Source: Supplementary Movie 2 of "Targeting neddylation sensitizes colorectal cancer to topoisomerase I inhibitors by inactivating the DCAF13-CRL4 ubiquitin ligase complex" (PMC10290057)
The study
The authors work on human colorectal cancer cells and on topoisomerase I (TOP1), a nuclear enzyme that cuts and reseals one DNA strand to relieve twisting. They study how cells respond to drugs that target TOP1, alone or combined with inhibitors of neddylation, ubiquitylation or the proteasome.

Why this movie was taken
It is one of eight films of TOP1 in live cells under different drug treatments. Here the cells had 2 h of SN38, the active form of the TOP1 drug irinotecan, with no other inhibitor; Movie 1 is the vehicle (DMSO) control. The cells are HCT116 according to the paper; the movie caption also mentions U2OS, apparently in error. TOP1 carries a HaloTag and is imaged by single-molecule fluorescence with inclined laser illumination and a 100x objective. Yellow-green signal is TOP1-HaloTag; the dye is not stated. Single panel, 500 frames, printed clock 0.00 to 9.98 s (about 0.02 s per frame). No scale bar.

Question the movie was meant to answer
How many TOP1 molecules are seen, and how do they move, after SN38 treatment?

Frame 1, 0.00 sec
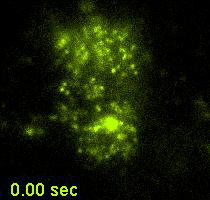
TOP1 relieves the twist that builds up in DNA during transcription and replication. It nicks one strand, stays joined to the cut end through its active-site tyrosine while the helix swivels, then reseals the strand and lets go. SN38 slots into that nick and blocks resealing, so TOP1 is held on DNA as a cleavage complex. From other work, cells can clear trapped TOP1 by ubiquitylation and proteasomal degradation, so the pool left after 2 h should reflect both trapping and removal. The film tests this through motion: DNA-bound TOP1 should stay almost in place from frame to frame, while free TOP1 should diffuse fast enough to blur or jump.

At the start, much TOP1 is still detectable in what is probably one nucleus, though the dimmer band across it could mean two neighbouring nuclei. Dozens of compact spots, some crowded into patches, fit TOP1 slow enough to stay sharp during a roughly 20 ms exposure; the haze between them fits moving or out-of-focus molecules. The intense body low in the signal holds far more than one molecule's light; it could be nucleolar TOP1 or a dye aggregate. One frame cannot show which spots are trapped, and spot number counts only labelled, in-focus TOP1.

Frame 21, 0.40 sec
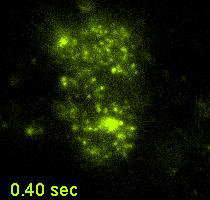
Two populations of TOP1 now separate by their motion. Several molecules or small groups hold their positions for the whole 0.4 s, including the bright spot near the middle of the upper signal, the pair beside it toward the edge, and a few in the dim band. Freely diffusing protein should travel microns in that time, so these are probably held on chromatin, as SN38-trapped cleavage complexes would be. Ordinary DNA binding could also last this long, so the DMSO film is needed to tell them apart. A spot well outside the main signal is just as still, so immobility alone does not prove DNA attachment.

Around these fixed points, TOP1 is more mobile: the small cluster at the flank keeps regrouping, and diffuse patches in the upper part break up and re-form. The haze there thins slightly, more likely through bleaching or molecules leaving focus than proteasomal removal, which is far slower. The intense body stays put, still either nucleolar TOP1 or an aggregate.

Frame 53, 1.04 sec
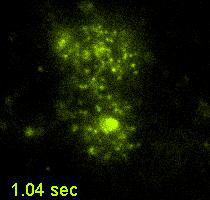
A subset of TOP1 is now held in place for about a second, far longer than a passing collision with DNA would last. The bright molecule or small group in the upper signal, its neighbour toward the edge and two spots in the dim band keep their positions throughout. SN38-trapped complexes would behave this way, though stable binding without drug could too.

The flank cluster I described as regrouping looks different on closer following: its lower member stays fixed until 1.02 s and is gone within one frame, while its upper partner comes and goes. Such one-step loss is what a single dye gives, so this spot is probably one TOP1, but bleaching and letting go cannot be separated by loss of light alone. A spot touching the intense body disappears by 0.62 s. The bright upper-flank patch and the intense body each lose only about a tenth of their light while the nucleus as a whole loses about a quarter. Both could be large stores of dye, though clipping in the body hides some of its fading, and their identity remains open.

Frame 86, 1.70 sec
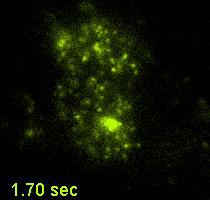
TOP1's slow pool is being refreshed as well as depleted: new spots settle while older ones hold. At the left of the dim band, a spot absent at 1.04 and 1.16 s appears by 1.26 s and keeps its place to 1.70 s. This is what a free TOP1 capturing DNA would look like, though a dye recovering from a dark state or a chromatin-bound molecule entering focus would look the same. Another spot nearby sits still at 1.48 and 1.60 s and is gone by 1.70 s, perhaps a brief, untrapped contact.

The bright upper spot, its edge neighbour and two dim-band spots have now held for about 1.7 s. Such stability suits SN38 cleavage complexes, but only the DMSO film can show whether the drug lengthens binding.

The haze in the upper region thins further, and a more compact spot stands out there from 1.48 s. With fewer moving or out-of-focus molecules still fluorescing, bound TOP1 becomes easier to see, so this need not mean more trapping.

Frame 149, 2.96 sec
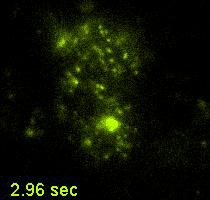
SN38-treated TOP1 still divides into long-held molecules and others that visit briefly, but even the long-held set is losing light, in abrupt steps. One of the two long-held dim-band spots goes dark at 2.18 s. The inner member of the edge pair drops by more than half at 2.46 s without vanishing. The bright spot inward of that pair loses about half its light at 2.82 s, and a dim spot stays at the same place, so this position probably held two or more labelled TOP1 molecules. Another edge spot above them and the other dim-band spot persist, now about 3 s in place. Bleaching would explain these steps as well as release, so binding lifetimes cannot be read directly.

Shorter stays are clearer. The spot at the left of the dim band, present since about 1.2 s, is gone by 2.12 s. Nearer the lower end of the nucleus, signal appears at 2.12 s and recurs at shifted positions, suggesting successive visitors or one loosely confined TOP1. On the left flank, compact spots at 2.12 s give way to haze, then two sharpen at 2.96 s, probably molecules binding or re-entering focus. SN38 therefore has not immobilised all detectable TOP1.

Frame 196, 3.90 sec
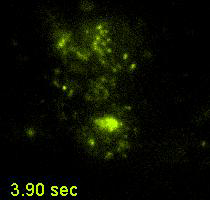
TOP1 keeps exchanging on time scales of tenths of a second beside molecules that stay put for seconds, so a mixture of held and mobile enzyme persists after SN38. One edge position, faint at 2.96 s, is bright again by 3.12 s and holds to 3.90 s. The weakening I noted was therefore temporary there: probably dye blinking, a focus change or a second TOP1 binding nearby, rather than permanent bleaching. The edge spot above it has now lasted almost 4 s, as a cleavage complex might; the faint one below is lost after 3.78 s.

On the left flank, a TOP1 spot stays through 3.42 s and is gone one frame later; another sits slightly away from 3.66 s and holds to 3.90 s, suggesting a new arrival. The close pair in the dim band fades by 3.44 s, leaving shifting haze. Below the intense body, a compact spot shifts over a few frames and settles by 3.56 s, then stays; a fainter neighbour makes it look elongated until about 3.64 s. This is what a mobile TOP1 slowing and then binding would look like, though entry into focus would also fit.

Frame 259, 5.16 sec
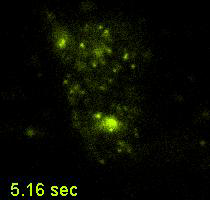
SN38-treated TOP1 shows a spread of residence times rather than two clean classes, from a few tenths of a second to more than five. The upper edge position stays occupied throughout, and its lower neighbour dims but remains in place, so both are good candidates for cleavage complexes, though ordinary stable binding or re-occupation would look similar.

Other molecules stay for intermediate times. The new arrival on the left flank and the spot below the intense body hold for 1.3 and 1.4 s and both go dark within a frame or two of 4.94 s, a coincidence that is not unlikely with so many spots switching. One in the dim band is clear only from 4.32 to 4.74 s. Release, bleaching or focal drift could end each stay.

Mobile TOP1 also persists. Haze stretches inward from the edge spot at 4.52 and 4.74 s, then recedes. In the upper region a compact spot appears by 4.94 s and can be followed in every frame to 5.16 s as it creeps away from the upper-flank patch at steady brightness. This TOP1 moves too slowly to be free and too far to be fixed, as transient or sliding contact with DNA might give. Another spot appears beside the intense body at 5.16 s. The crowded upper patch is now sparser, probably from bleaching.

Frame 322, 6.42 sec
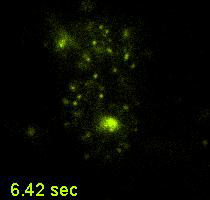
TOP1 is still binding at new sites after SN38, so a mobile pool remains beside the long-held molecules. On the left flank, one spot settles by 5.80 s and a partner beside it by 6.00 s, and both hold to 6.42 s. A third, near the centre, also holds from 6.00 s. Free TOP1 capturing DNA would look like this, though a molecule entering focus or a dye recovering could too.

Other visits are shorter: the spot beside the intense body fades by 5.36 s and merges into haze by 5.58 s, and spots in the upper region change position at almost every look.

Both edge positions stay occupied, the upper now for over six seconds, and two more inward of them last the whole interval. These fit cleavage complexes, or stable drug-free binding.

Spots now lie across the dim band, which weakly favours one nucleus over two. Haze is thinner by 6.42 s, so sharper spots need not mean more trapping.

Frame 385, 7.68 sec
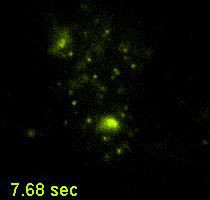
SN38-treated TOP1 is still turning over around a few persistent positions, and the longest-held candidate now comes apart in steps. The upper edge position proves to be at least two TOP1 molecules side by side: its elongated signal loses one end within a frame or two at 6.54 s, leaving a single round spot, and that spot falls to a faint remainder at about 7.4 s. A weaker spot just above it stays throughout. Release, bleaching or blinking would each fit, so this does not show cleavage complexes reversing. Its lower neighbour holds throughout, as does a central spot that dims at 7.26 s and recovers.

Shorter stays end one by one on the left flank: of three neighbouring spots at 6.64 s, one is gone by 6.84 s and a second by 7.0 s, while the third remains. Above them, haze gives way to an elongated signal topped by a spot at 7.26 s, then disperses, probably mobile TOP1 pausing briefly. Below the intense body, a spot new at 7.04 s stays to 7.68 s, suggesting fresh binding or entry into focus. Several upper spots vanish within 0.2 s, so mobile or weakly bound TOP1 persists despite the drug.

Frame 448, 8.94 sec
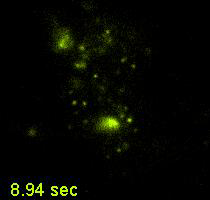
SN38-treated TOP1 keeps exchanging around a few stable positions, and one central molecule shows why disappearance cannot be read as release. It dims strongly at 8.50 to 8.56 s, recovers at the same place by 8.64 s, dims again at 8.72 to 8.76 s and is bright from 8.78 s onward. Two gaps of under 0.1 s at one position are most simply dye blinking on a still-bound TOP1, although new molecules could have reoccupied the site.

On the left flank, the remaining TOP1 spot persists and gains a neighbour at 7.82 s. Both are still in place at 8.94 s, the older one now for almost 3 s, fitting stable capture, trapped or not. The lower edge spot also holds. Where the upper edge position faded, a faint signal remains, and a brighter spot joins it from 8.56 s and drifts inward by 8.94 s, so it is more likely a different, slowly moving molecule than recovery of the old one.

Shorter visits continue: one spot near the centre is fixed from 8.30 to 8.66 s and then gone, while haze below the upper patch condenses into an elongated signal by 8.72 s that has spread sideways by 8.94 s, probably confined or slowly moving TOP1. A mobile fraction therefore persists despite the drug.

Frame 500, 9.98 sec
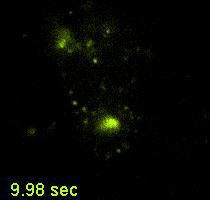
TOP1 is still a mixture of held and exchanging molecules when the film ends, even as two of the steadier positions go dark. The central molecule stays in place through 9.62 s and is gone from 9.64 s onward, longer than its earlier blinks; bleaching or release would both fit. The lower edge spot, one of the best cleavage-complex candidates, goes dark at 9.88 s, too late to see whether it returns.

New binding continues. A TOP1 spot lights above the central site in the very frame in which that one is lost, with similar brightness, and stays. It is probably a separate molecule, though a jump by the same TOP1 cannot be excluded. On the left flank one spot persists, while its neighbour vanishes at 9.56 s; below that site, signal from about 9.8 s keeps shifting and has not settled. Beneath the upper patch, the elongated signal disperses by 9.12 s, and short-lived spots follow, as expected of mobile TOP1.

After 2 h of SN38, then, detectable TOP1 remains and part of it still moves. Set against the DMSO film, it is held far longer: about 46% of spots here still have a spot at the same place 1 s later, against about 11% with DMSO. This fits trapping on DNA, although each film shows one cell, and spot number cannot be compared because brightness and cell area differ.

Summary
TOP1 nicks DNA, lets the helix swivel, and reseals it; SN38 blocks resealing and holds the enzyme on DNA. In this film, made after 2 h of SN38, TOP1 behaves as a mixture weighted toward held molecules. At 0.00 s about 65 to 80 spots lie within haze, probably in one nucleus. Some positions stay occupied for seconds: the upper edge site, at least two molecules side by side, until 6.54 and about 7.4 s, and the lower edge site until 9.86 s, with dimming at 2.46 to 3.04 s. These are good cleavage-complex candidates. Many spots switch on or off within one frame, as single dyes do. Other molecules stay for about a second or a few tenths, new spots keep settling, for example at 1.2, 6.0 and 9.64 s, and at least one creeps slowly (4.94 to 5.16 s). Shifting haze fits mobile or out-of-focus TOP1.

Spots and haze thin steadily: nuclear signal halves by about 3.4 s, and some 11 to 17 faint spots remain at 9.98 s. Bleaching is the likeliest cause, since trapped TOP1 took hours, not seconds, to be cleared in other cells (PMC8373905). The intense body and an upper flank patch outlast most spots.

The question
Motion is largely answered, number only partly. About 46% of spots here still have a spot at the same place 1 s later, and 35% after 2 s; in the DMSO film the values are 11% and 6%, with similar spot widths. The three SN38 combination films examined (with PEV, TAK243 or BTZ) give 48 to 56% at 1 s. This agrees with earlier work in which 2 h of camptothecin immobilised most TOP1-HaloTag molecules (PMC8373905). SN38 therefore goes with much longer binding, yet does not immobilise all TOP1. The signal here also fades faster than with DMSO (12% against 59% left at the end), so bleaching, if anything, hides some of the difference. Moving TOP1 replacing bleached molecules in the DMSO cell, or different illumination, could explain the faster fading.

Dozens of molecules are detectable at the start, but crowding, focus, incomplete labelling and differing brightness and cell area prevent a comparison of TOP1 number. The earlier work found a 45% loss after camptothecin; this film alone cannot test that. Each film is one cell, so several cells per treatment are needed.

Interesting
First, the intense body and upper flank patch keep their places and roughly half their light while the rest of the nucleus falls to about a seventh; clipping hides part of the body's fading. They could be nucleolar TOP1 refreshed by exchange, or dye aggregates. Trapped TOP1 is reported to be cleared from nucleoli (PMC13221645), so a retained pool would matter. Low confidence; test with a nucleolar marker, photobleaching recovery, and dye in cells lacking the tag.

Second, some positions dim and recover, such as the lower edge site at 2.46 to 3.04 s and the central one twice near 8.5 and 8.7 s, and at 9.64 s one spot vanishes in the frame in which another of similar brightness lights above it. Blinking, repeated capture at a favoured site, or for the last a jump, could explain these; blinking is likeliest for the brief gaps, coincidence for the swap. Compare with HaloTag-H2B and use two dyes on TOP1.

Third, a signal outside the main area stays almost fixed from 0.00 to 9.98 s. It is about twice as broad as a single TOP1 spot and fades slowly, so it is probably out of focus or an extended cluster rather than one molecule. It could be cytoplasmic TOP1 or dye below the focal plane; I have only a weak preference for dye. Membrane and DNA stains plus untagged cells would decide.

